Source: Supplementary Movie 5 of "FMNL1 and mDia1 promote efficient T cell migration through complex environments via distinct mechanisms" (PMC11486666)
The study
The authors compare FMNL1 and mDia1, two actin-polymerising formins expressed in T cells, using mouse T cells lacking one or the other, and measure motility in lymph nodes, on flat surfaces and in collagen gels of different densities.

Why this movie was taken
It is the high-density example (2.0 mg/mL rat-tail collagen I, with 100 ng/mL CXCL10) of the 3D gel experiments; a companion movie uses 0.5 mg/mL. Mouse T cells activated ex vivo were dye-labelled by genotype, mixed and embedded in the same gel: WT green, FMNL1 KO cyan, mDia1 KO red. The dyes (CFSE, CTV, CTFR) only identify genotype. Lines show a tracked cell's path over the prior 10 min. Single panel, time-lapse confocal, apparently a maximum Z-projection (3 µm Z-steps), one frame every 30 s for 30 min; clock in min:s. Scale bar 50 µm. The collagen is not labelled.

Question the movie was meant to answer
How do T cells of the three genotypes move in a dense 3D collagen matrix, and do they differ?

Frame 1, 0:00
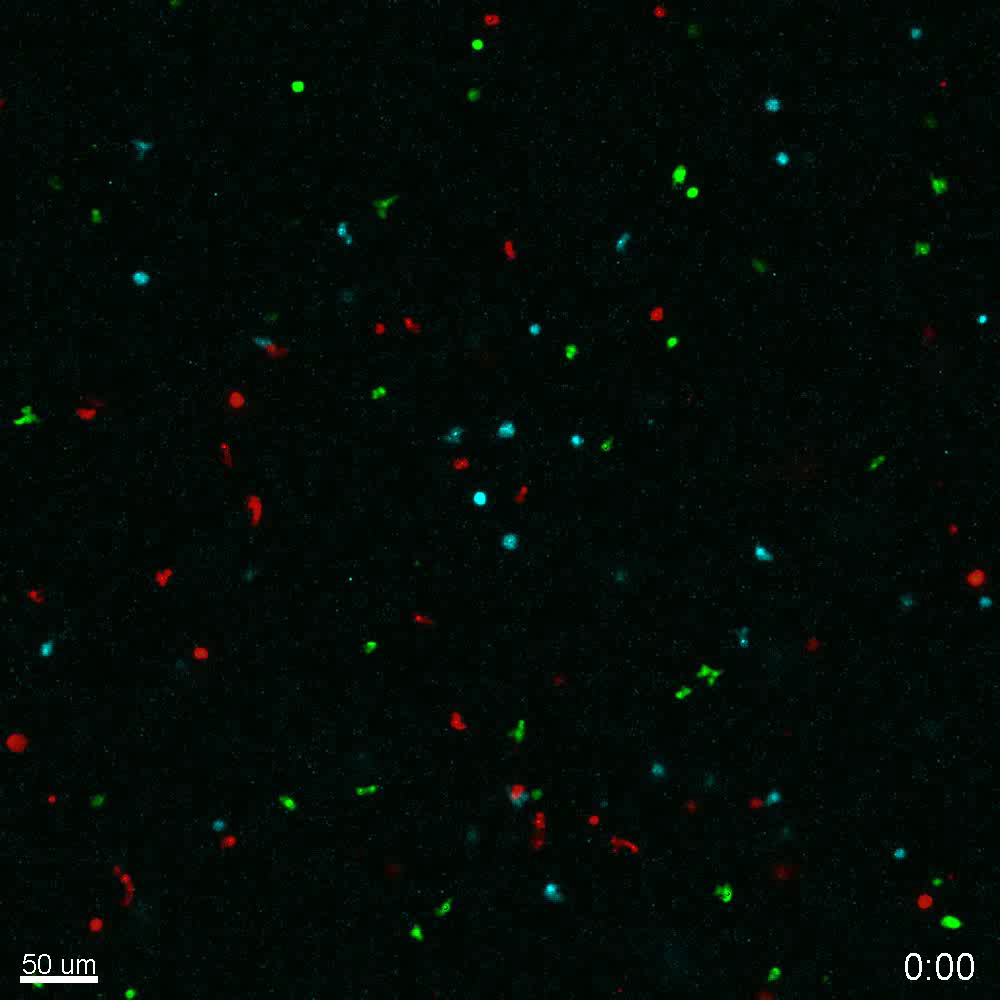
Activated T cells of three genotypes share one dense collagen gel, so each must push its body and nucleus through the same unlabelled fibre mesh. In other work, T cells cross such matrices in an amoeboid way, with little adhesion and no need to digest the fibres: actin polymerisation extends the front, and myosin contractility pulls up or squeezes the rear. CXCL10 acts through CXCR3, which activated T cells usually carry, to promote motility. The nucleus is the stiffest, bulkiest part, so small pores make its passage limiting. FMNL1 and mDia1 both build unbranched actin filaments; losing either tests whether one can cover for the other under confinement.

The population is already mixed in shape. Many WT cells are lobed or forked, as if several protrusions were probing gaps between fibres. Several mDia1 KO cells are stretched or bent, about 20–25 µm long, probably threading through narrow spaces, while others are round. Many FMNL1 KO cells are compact, though a few are irregular or protrusive. Rounded cells occur in all three genotypes and could be paused, trapped, unpolarised or dying. No tracks exist yet, so shape shows which cells are polarised or deformed, not which ones move.

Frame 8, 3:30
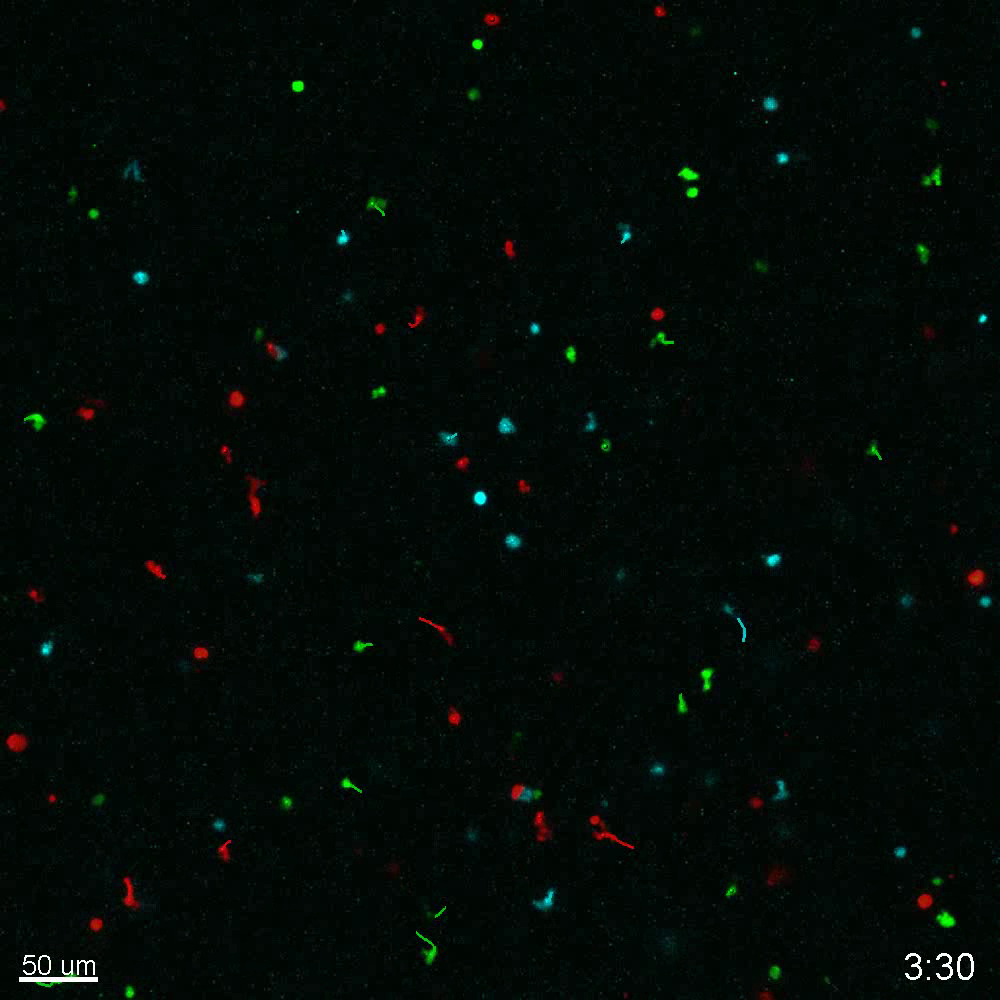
Cells of all three genotypes are now crossing the dense gel, so neither formin is strictly required to move here. Two mDia1 KO cells and one FMNL1 KO cell each leave paths of about 20–25 µm, roughly 6–7 µm/min. Several WT cells advance about 10–20 µm. These are only the fastest individuals, so they do not rank the genotypes.

A forked WT cell suggests how a route is chosen: it withdraws its branches, rounds up, then extends into a two-lobed, waisted shape. Probably one protrusion wins and the body is squeezing through a narrow gap, though no nucleus is labelled to confirm it.

Shape proves a poor guide to movement. One compact FMNL1 KO cell becomes irregular and shifts about 15 µm, while some stretched mDia1 KO cells deform almost in place. Many smooth, round cells of every genotype stay fixed, which argues against bulk gel drift. Some WT cells fade, probably leaving the imaged depth.

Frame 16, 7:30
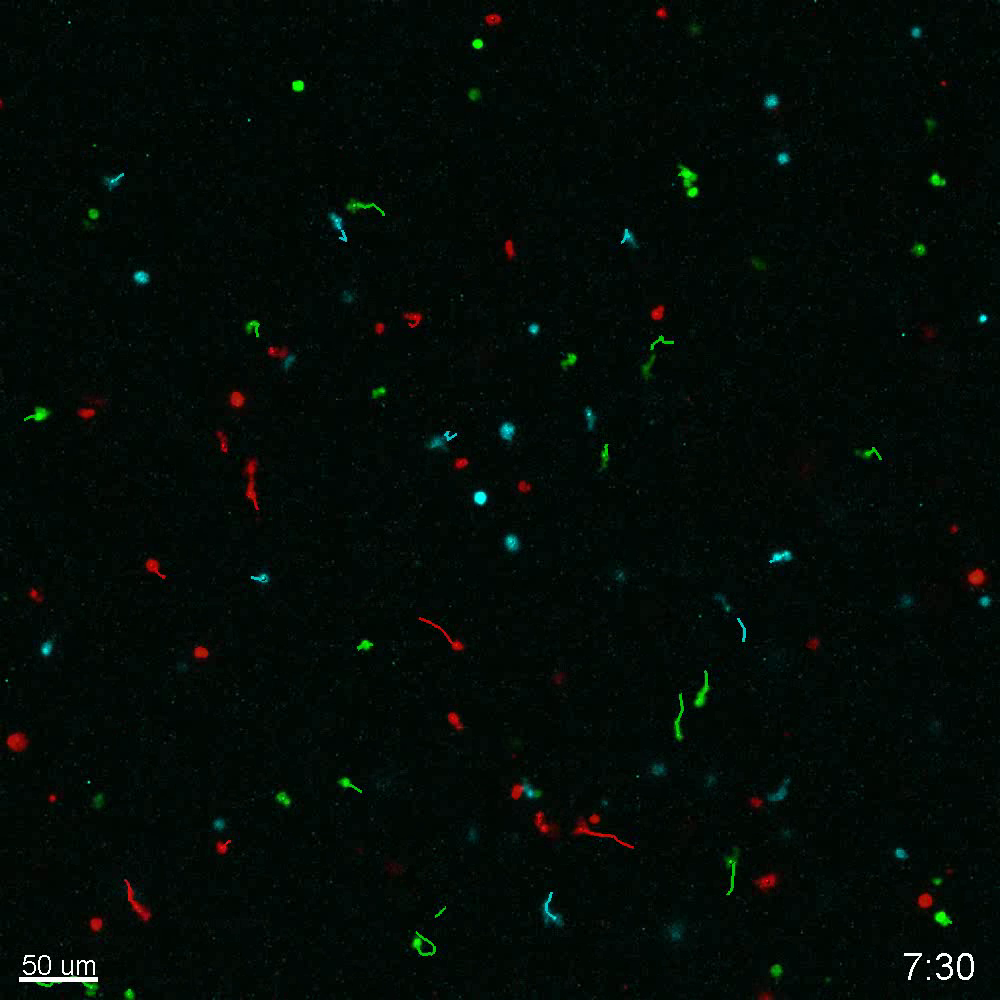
Movement in the dense gel is proving stop-and-go for most cells: individuals alternate between running and stalling, so an early lead does not predict the next few minutes. The mDia1 KO cell with the long curved path draws its stretched body into a compact knob by about 5:00, then stops. The early FMNL1 KO runner also barely advances, though it is dim and may be partly out of depth. The other mDia1 KO leader, running among neighbouring mDia1 KO cells, keeps going about 15 µm (roughly 4 µm/min), so sustained movement is still possible without mDia1. Meanwhile, three WT cells cover about 18–22 µm each, roughly 5 µm/min.

The waisted WT cell shows the cycle: its mass gathers in the leading lobe, leaving a thin tail, then it broadens, probes sideways and extends forward again. Probably actin-driven protrusion opens a route and rear contraction brings the body through.

Another WT cell loops back close to its start, perhaps refused by small pores. Some formin-deficient cells still start moving: a compact FMNL1 KO cell elongates and shifts over 10 µm. Most round cells remain fixed, suggesting lasting arrest rather than brief pauses.

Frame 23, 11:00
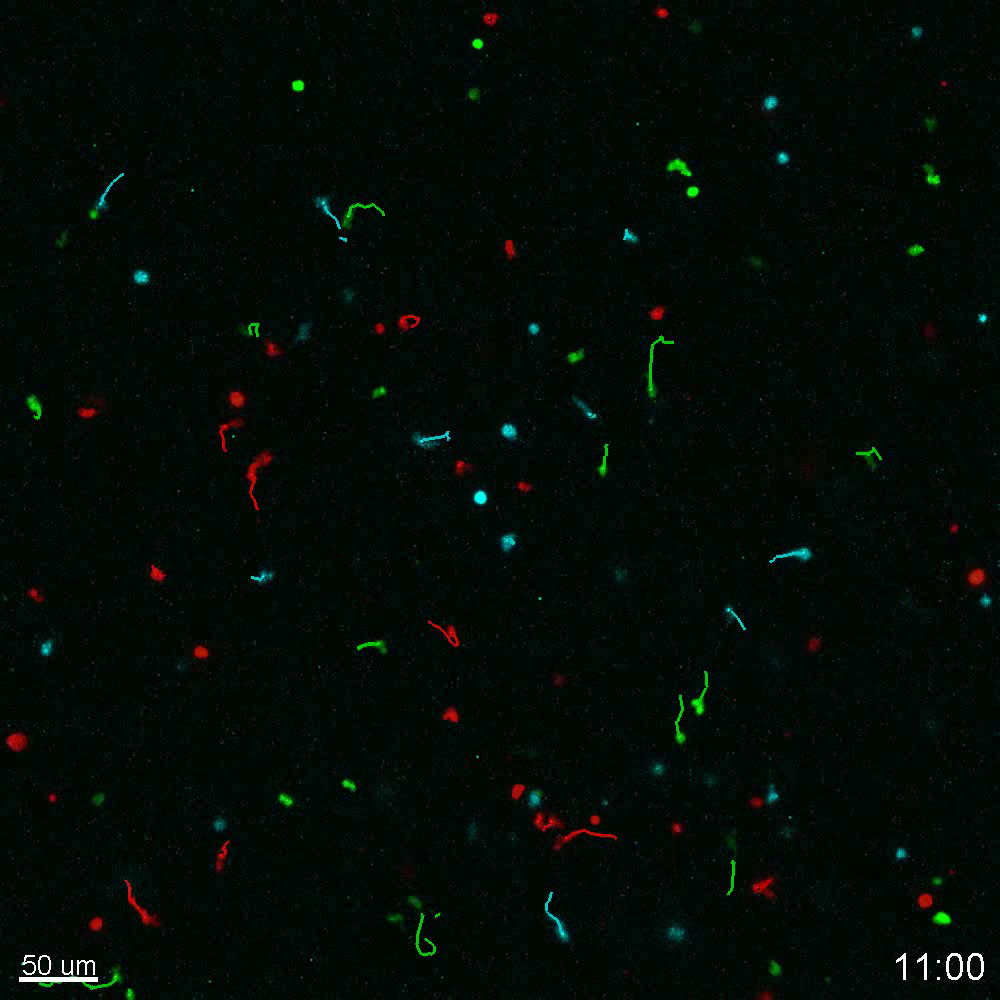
The stalled cells are not all spent: some re-polarise and leave by another route. The mDia1 KO cell that had stopped now reverses, moving about 8–10 µm back beside its earlier path. It has probably built a new front at its former rear, perhaps reusing the gap it had opened, though the fibres are unseen. The WT cell that looped also escapes, heading off about 20 µm in a new direction.

FMNL1 KO cells join the movers: five advance about 10–16 µm (roughly 3–4.5 µm/min), so the remaining formins or Arp2/3 can probably support forward growth and body passage for minutes at a time. The mDia1 KO runner near its neighbours adds a similar distance, about 15 µm, and other WT cells cover about 14–17 µm, so no genotype stands out. Conversely, two WT runners lying close together hold their position while one still changes shape, so stalling also occurs with both formins present. The smooth, round cells of each genotype remain fixed, strengthening the case for lasting arrest.

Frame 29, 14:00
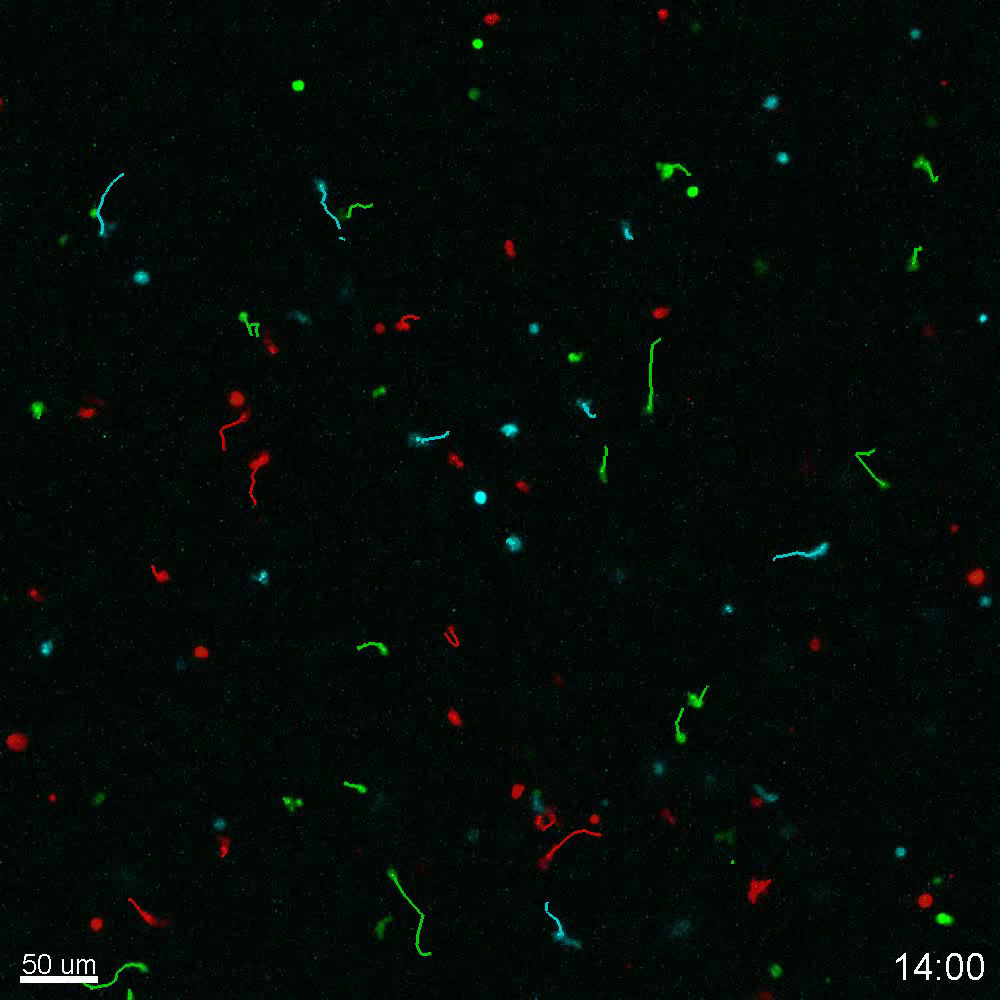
The same route-choosing cycle now appears without FMNL1: one KO runner spreads into a forked front, then gathers into a single elongated arm and advances about 13 µm. This weakens the idea that FMNL1 is needed to probe gaps or commit to one; mDia1, other formins or Arp2/3 probably sustain the protrusions. Two more FMNL1 KO cells cover about 12–18 µm, while the early FMNL1 KO runner stays small and compact.

The escaped WT looper bursts ahead about 17 µm in roughly 1.5 min, then slows, as if crossing an easy stretch before meeting tighter mesh. Other WT cells restart, two advancing 17–19 µm, but the paired WT runners remain stalled.

Among mDia1 KO cells, the one near its neighbours continues about 15 µm along a curve, whereas the reversed cell stalls and dims. Another grows spiky protrusions almost in place: its actin still remodels, but probing does not become body movement.

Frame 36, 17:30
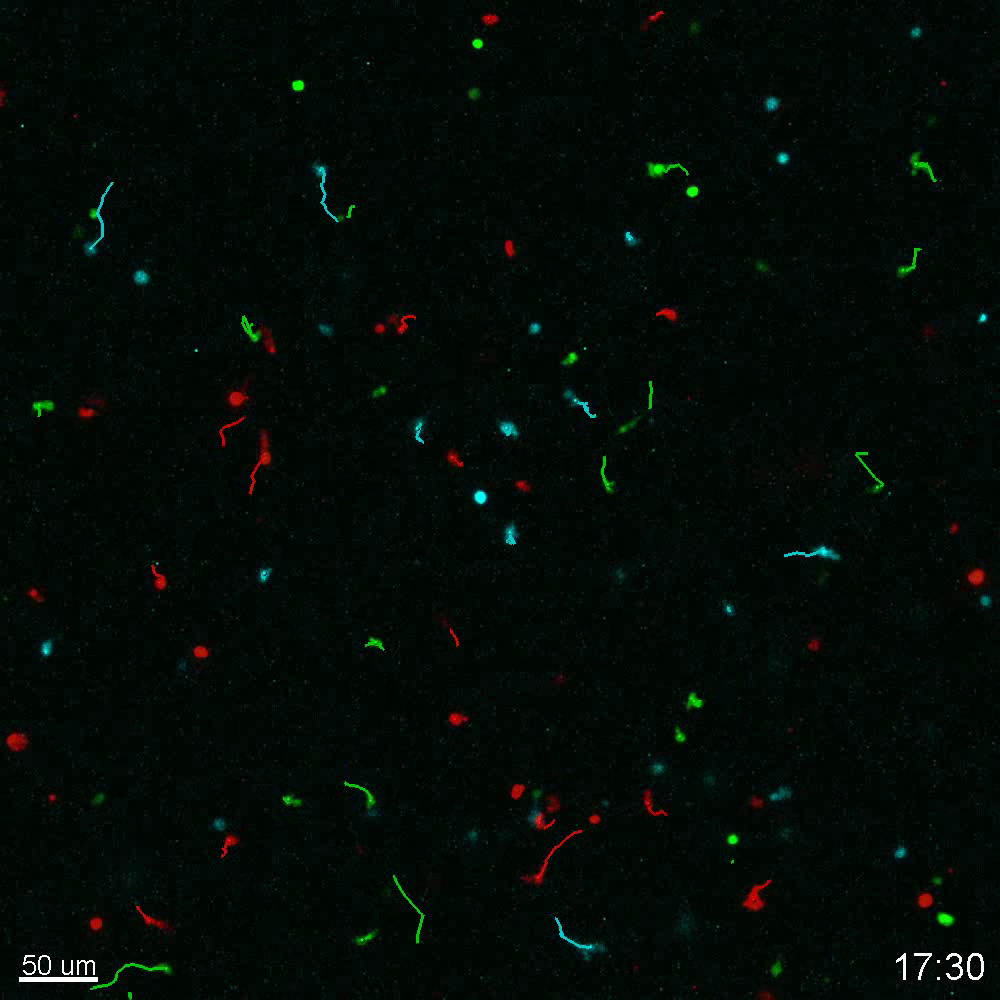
Protrusion and body movement are now separating in some cells, which is where dense pores should hold a cell up. One mDia1 KO cell pushes a thin front about 13–15 µm ahead while its rounded body stays put, probably because the nucleus or rear cannot yet follow. By contrast, an FMNL1 KO cell advances about 17 µm along the direction its arm already pointed, so without FMNL1 a front can still commit the body to a route.

The spiky mDia1 KO cell, earlier near-stationary, now compacts and shifts about 8 µm, so its probing was not wholly unproductive. Another mDia1 KO cell starts up and covers about 17 µm, so losing mDia1 does not abolish passage. The long-running mDia1 KO cell near its neighbours advances and, at about 17:00, sends its front off nearly at right angles to its path.

Others turn too: an FMNL1 KO cell swings about 90°, and a WT cell backs up roughly 15 µm. A WT runner veers and thins into a stretched shape, probably threading a gap, while the escaped looper and paired WT runners stay stalled. Stalling and rerouting thus occur with both formins present.

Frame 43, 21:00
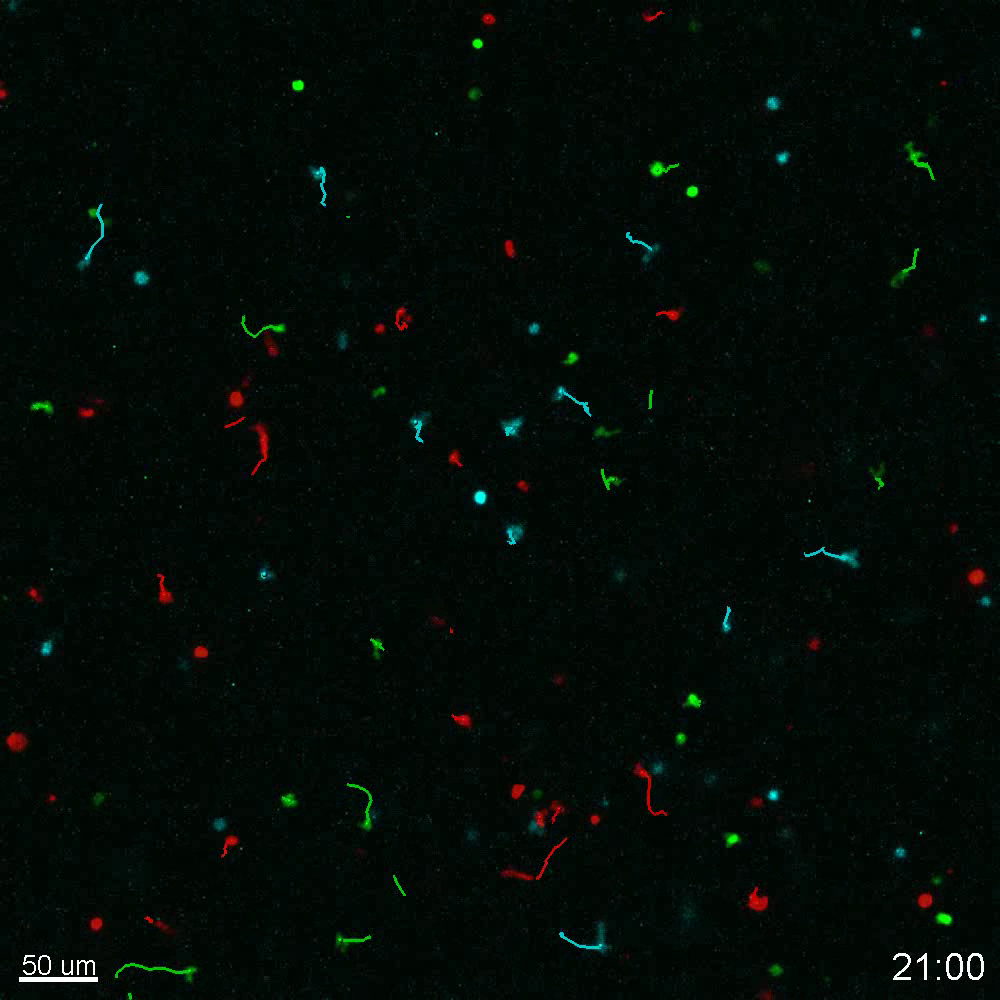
The mDia1 KO cell that had been held up behind its thin front now gets its bulk through: from about 19:00 its widest part shifts some 20 µm from the rear to the leading end, while the tip and tail each move only about 5 µm, leaving a more even, bent band. This suggests the earlier hold was a delay rather than a failure of contractility; probably the nucleus has moved forward, though it is unlabelled. In other work, T cells in constrictions build actin behind the nucleus through FMNL1 (PMC7308091), which this cell still has. Another mDia1 KO cell advances about 20 µm and then broadens its front, as if meeting a new choice of pores, and the one near its neighbours stretches along its new direction.

FMNL1 KO cells split: three advance roughly 12–17 µm, but two others spread several protrusions almost in place, so probing without progress is not special to mDia1 loss. A further FMNL1 KO cell rounds up.

The WT cell that backed up escapes at an angle, covering about 17 µm, mostly after 19:00. Other WT runners continue about 15 µm. Smooth, round cells of each genotype remain fixed.

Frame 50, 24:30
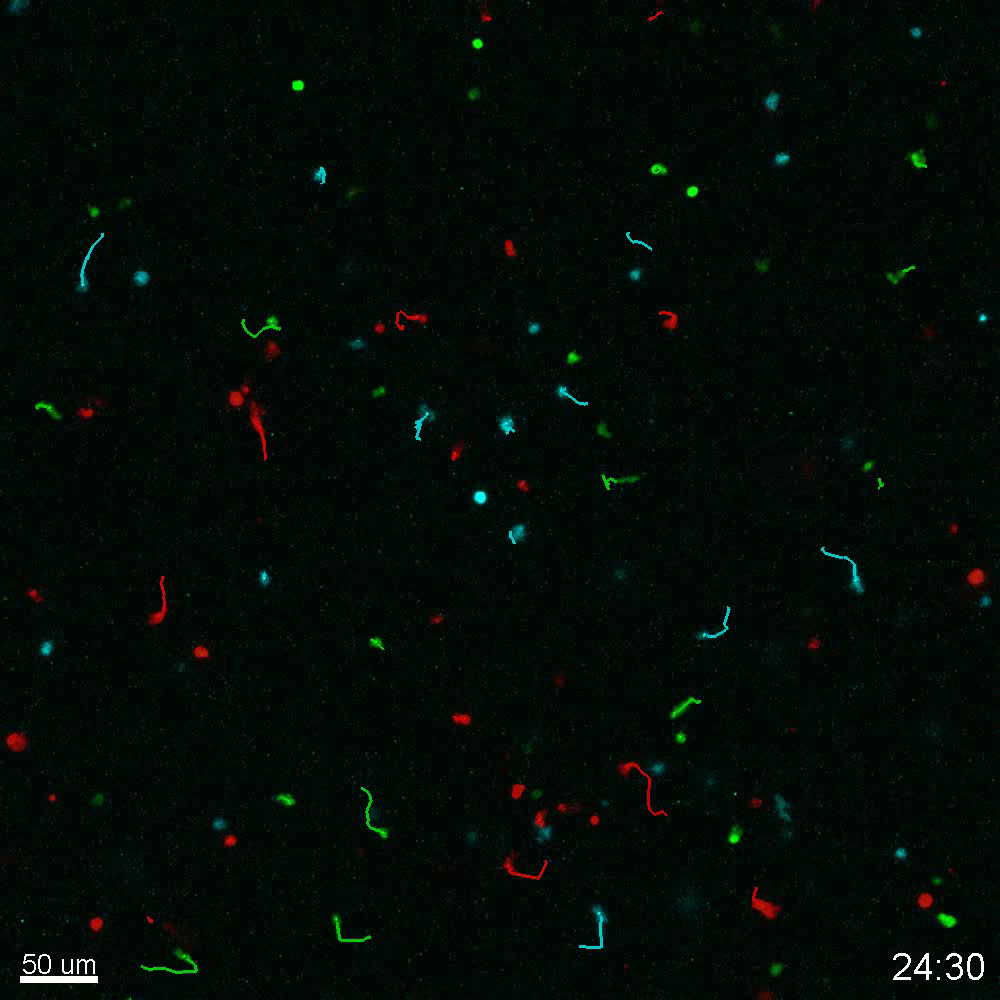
Turning sharply, rather than pushing straight on, is how many runners now make progress, which fits cells re-choosing pores at each junction. Three FMNL1 KO cells swing close to 90° and cover about 15–20 µm. One of them already had an arm pointing along the new path, so the front chose first and the body followed. A WT cell makes a similar turn. The mDia1 KO cell that had broadened its front veers sideways about 10 µm. The mDia1 KO cell whose bulk had caught up with its thin front now runs on about 12–14 µm, supporting the view that its hold was only a delay.

A WT cell shows passage best: it pushes out a small lobe, becomes two lobes joined by a waist by 23:00, then its mass shifts into the new lobe, leaving a stretched cell about 13 µm on. Probably a narrow gap pinches the body, with rear contraction driving contents through.

The FMNL1 KO cell that had rounded up sends out a dim protrusion from about 22:00, and its bulk drains into that branched extension over the next 1–2 min. Rounding is therefore reversible in some cells. Two spread FMNL1 KO cells still probe almost in place.

